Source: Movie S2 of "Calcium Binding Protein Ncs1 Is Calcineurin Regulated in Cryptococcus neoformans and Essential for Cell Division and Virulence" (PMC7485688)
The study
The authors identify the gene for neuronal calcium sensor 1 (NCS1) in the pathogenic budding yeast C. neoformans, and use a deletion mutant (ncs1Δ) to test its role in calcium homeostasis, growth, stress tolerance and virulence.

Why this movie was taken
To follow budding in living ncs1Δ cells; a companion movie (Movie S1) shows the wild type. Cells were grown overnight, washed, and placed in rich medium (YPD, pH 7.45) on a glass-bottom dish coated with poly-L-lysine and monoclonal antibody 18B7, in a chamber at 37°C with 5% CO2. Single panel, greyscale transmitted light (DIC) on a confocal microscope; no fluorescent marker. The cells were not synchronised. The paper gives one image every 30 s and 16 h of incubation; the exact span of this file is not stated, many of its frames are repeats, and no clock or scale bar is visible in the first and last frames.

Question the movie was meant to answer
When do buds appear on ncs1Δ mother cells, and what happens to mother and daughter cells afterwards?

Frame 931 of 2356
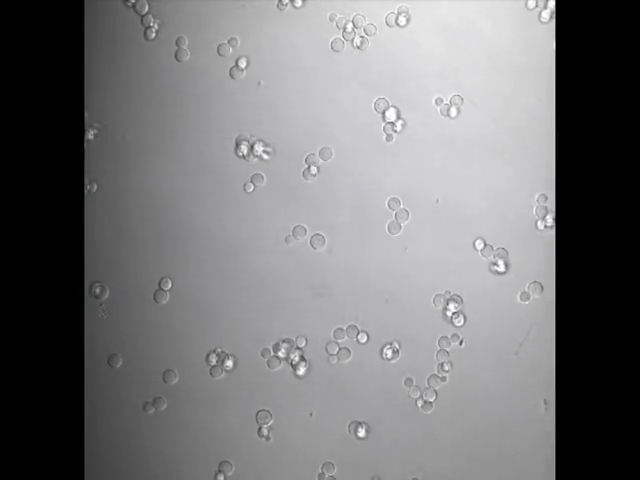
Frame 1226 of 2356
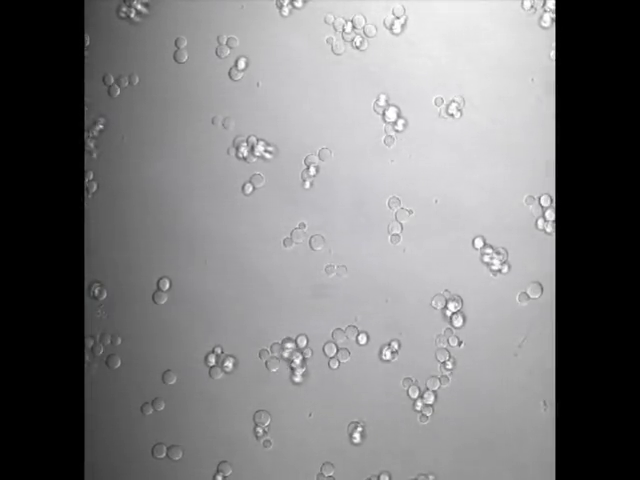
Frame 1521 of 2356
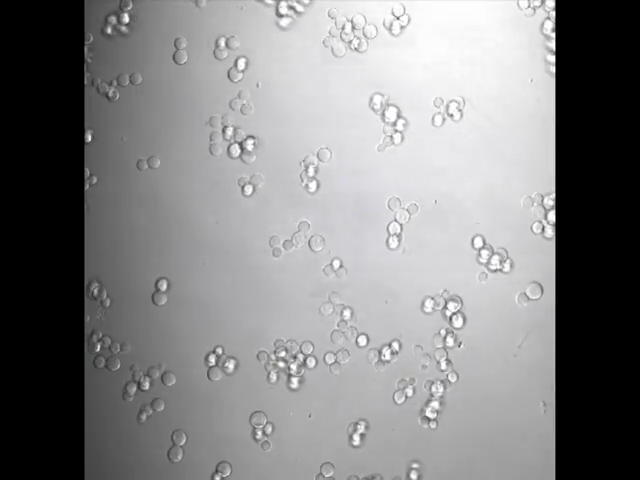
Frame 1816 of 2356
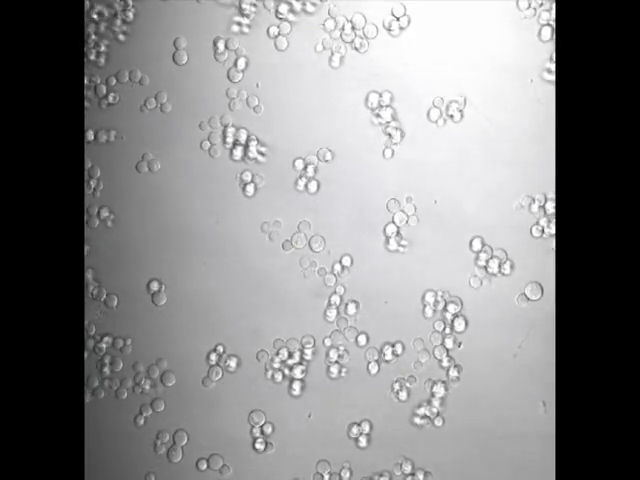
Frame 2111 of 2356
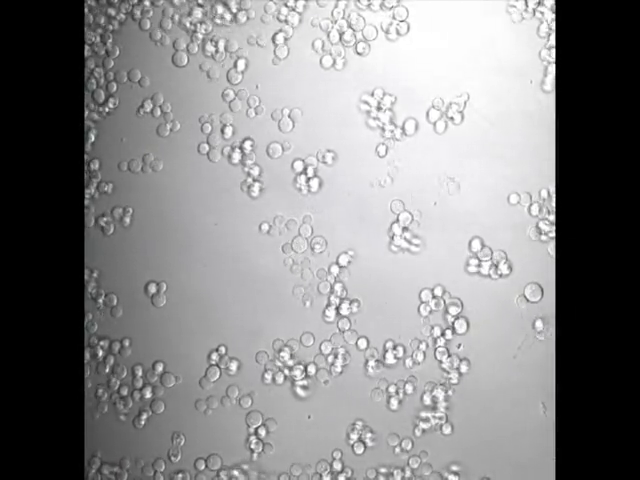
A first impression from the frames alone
An older daughter stays small while a younger cell in the same group overtakes her and apparently buds first. Seen: the bud begun on the outer side by about 709 reaches roughly half its neighbour's width by 875, then hardly grows through at least 1750. A later bud in the same group, a small tip near 1279 and bright by 1346, is larger than her by about 1521. A further bud appears beside this younger cell by about 1816. Established knowledge: small daughters normally grow to a size threshold before budding. Inference: the older bud may be growth-arrested, for example by poor organelle or nuclear inheritance or an aborted cycle, because her neighbours grow in the same medium. Who owns the later buds is uncertain.

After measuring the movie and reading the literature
Overtaken small daughter keeps growing, not stalled
In yeast lacking the calcium sensor Ncs1, one small daughter cell is overtaken in size by a later-born neighbour, but she goes on growing slowly, so her growth has not stopped; whether her division cycle is blocked or only late cannot be told from this film.

Two tests the arrest idea needs could not be made: there is no nuclear, vacuolar or DNA marker, and wild-type daughters could not be measured (3 of 3 fits unreliable). What follows concerns growth and timing only.

The first reader saw an older daughter stay small while a younger cell overtook her and seemed to bud first. The overtaking is real, in one group. A lone mother buds at about frame 201; that daughter, D1, makes bud S at about 705 and, it appears, bud B at about 1275-1305. B is wider than S by about 1481.

S does not stop growing. She is about 8.8 px wide at 885, roughly 60-65% of her grandmother rather than half, then 10.2 px at 1333, 11.6 at 1717 and 13.0 at 2101. The rise holds in both halves of 885-1765 (3.0 and 3.7 px per 1000 frames) and with a second estimator, about 2.4-fold in volume if she is a sphere. A cell that is not growing stays near 17 px in the same fit. Two other unbudded mutant cells grow faster than S before frame 500 (about 5) and read flat or falling later, so her pace lies within their range but is not identical.

The claim that B buds first is weak. The bud at about 1753 arises where B's neck had been, which suits D1 budding again, though B is not excluded. S has no certain bud by the end.

Is she blocked or late? A lone cell, U2, stays unbudded until about 1949-1981 and then buds. A daughter, Q, buds about 1,150 frames after emerging. But two other daughters never visibly bud for most of the film. Thus 1 of 4 slow daughters was seen to bud, and these were chosen by eye.

The paper reports late and variable budding, and Fig 7C plots it as a very wide spread; it does not separate mothers from daughters or measure size. The nearest paper opened describes small budding-yeast daughters that stop dividing in low metal while mothers continue, and notes the usual longer G1 of small daughters. Unbudded G2 delay is known in Cryptococcus.

Seen: overtaking and continued growth in 1 of 1 lineage. Inferred, about 65%: an ordinary late budder within the mutant's known spread. Untested: cause.

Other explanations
1. Budding block in a growing cell, for example an unbudded G2 delay: about 20%. For: no certain bud on S in about 1,650 frames; 2 other daughters also never visibly bud. Against: Q and U2 eventually bud. DNA content untested.
2. Growth arrest or death from failed nuclear or organelle inheritance: about 5%. Against: about 2.4-fold volume rise and continued growth to about 2100. A growing cell with an inheritance defect is not excluded.
3. Focus or overlap makes the whole size difference: about 5%. For: B is in another plane. Against: S is isolated and sharp for about 877-1697.
4. B settled from elsewhere: under 3%; she grows from a tip.
5. Owner of the 1753 bud: D1 about 70% (neck site, fairly even spacing), B about 30%. The spacing alone does not decide it: B would have budded about 480 frames after emerging, and D1 took about 500.

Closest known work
Nearest opened: PMC3658268, S. cerevisiae in low metal. Daughters about 35% smaller stop dividing while mothers continue; it also states that daughters are normally born small with a longer G1, more so in poor growth. Same: a mother keeps budding while a small daughter does not. Differs: species, metal limitation, an arrest quantified over many cells. Left as new: only the single-lineage description in ncs1-deletion Cryptococcus.
PMC7485688 (source, opened): delayed, variable budding in the same movie; no daughter size.
PMC8510536 (opened): Cryptococcus unbudded 2C arrest under stress; population DNA content, not lineages.
PMC2756959 (abstract opening only): smaller S. cerevisiae daughters have a longer G1.
PMC11908158 (abstract opening only): calcineurin and cytokinesis under heat in C. deneoformans.

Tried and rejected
Tracking of B, early D1 and two upper-left pairs drifted off the cells; not used. B was measured by chords that snap to whole pixels. Q's size fit failed twice: it shrinks from 10.2 to 7.2 px while the pictures show growth, so Q is timed by eye only. Wild-type fits gave slopes of -7.5, 8.2 and -8.4 px/1000 frames for 3 cells, too inconsistent to use. In the first draft I said S grows at the same rate as U1; that depended on the window chosen and is narrowed here. Frame to minute: matching Fig 7B by eye gives about 0.3 min per frame, rough, so frames are the unit. Near-identical steps: 10 of 588; drift about 10 px, mostly before frame 200.

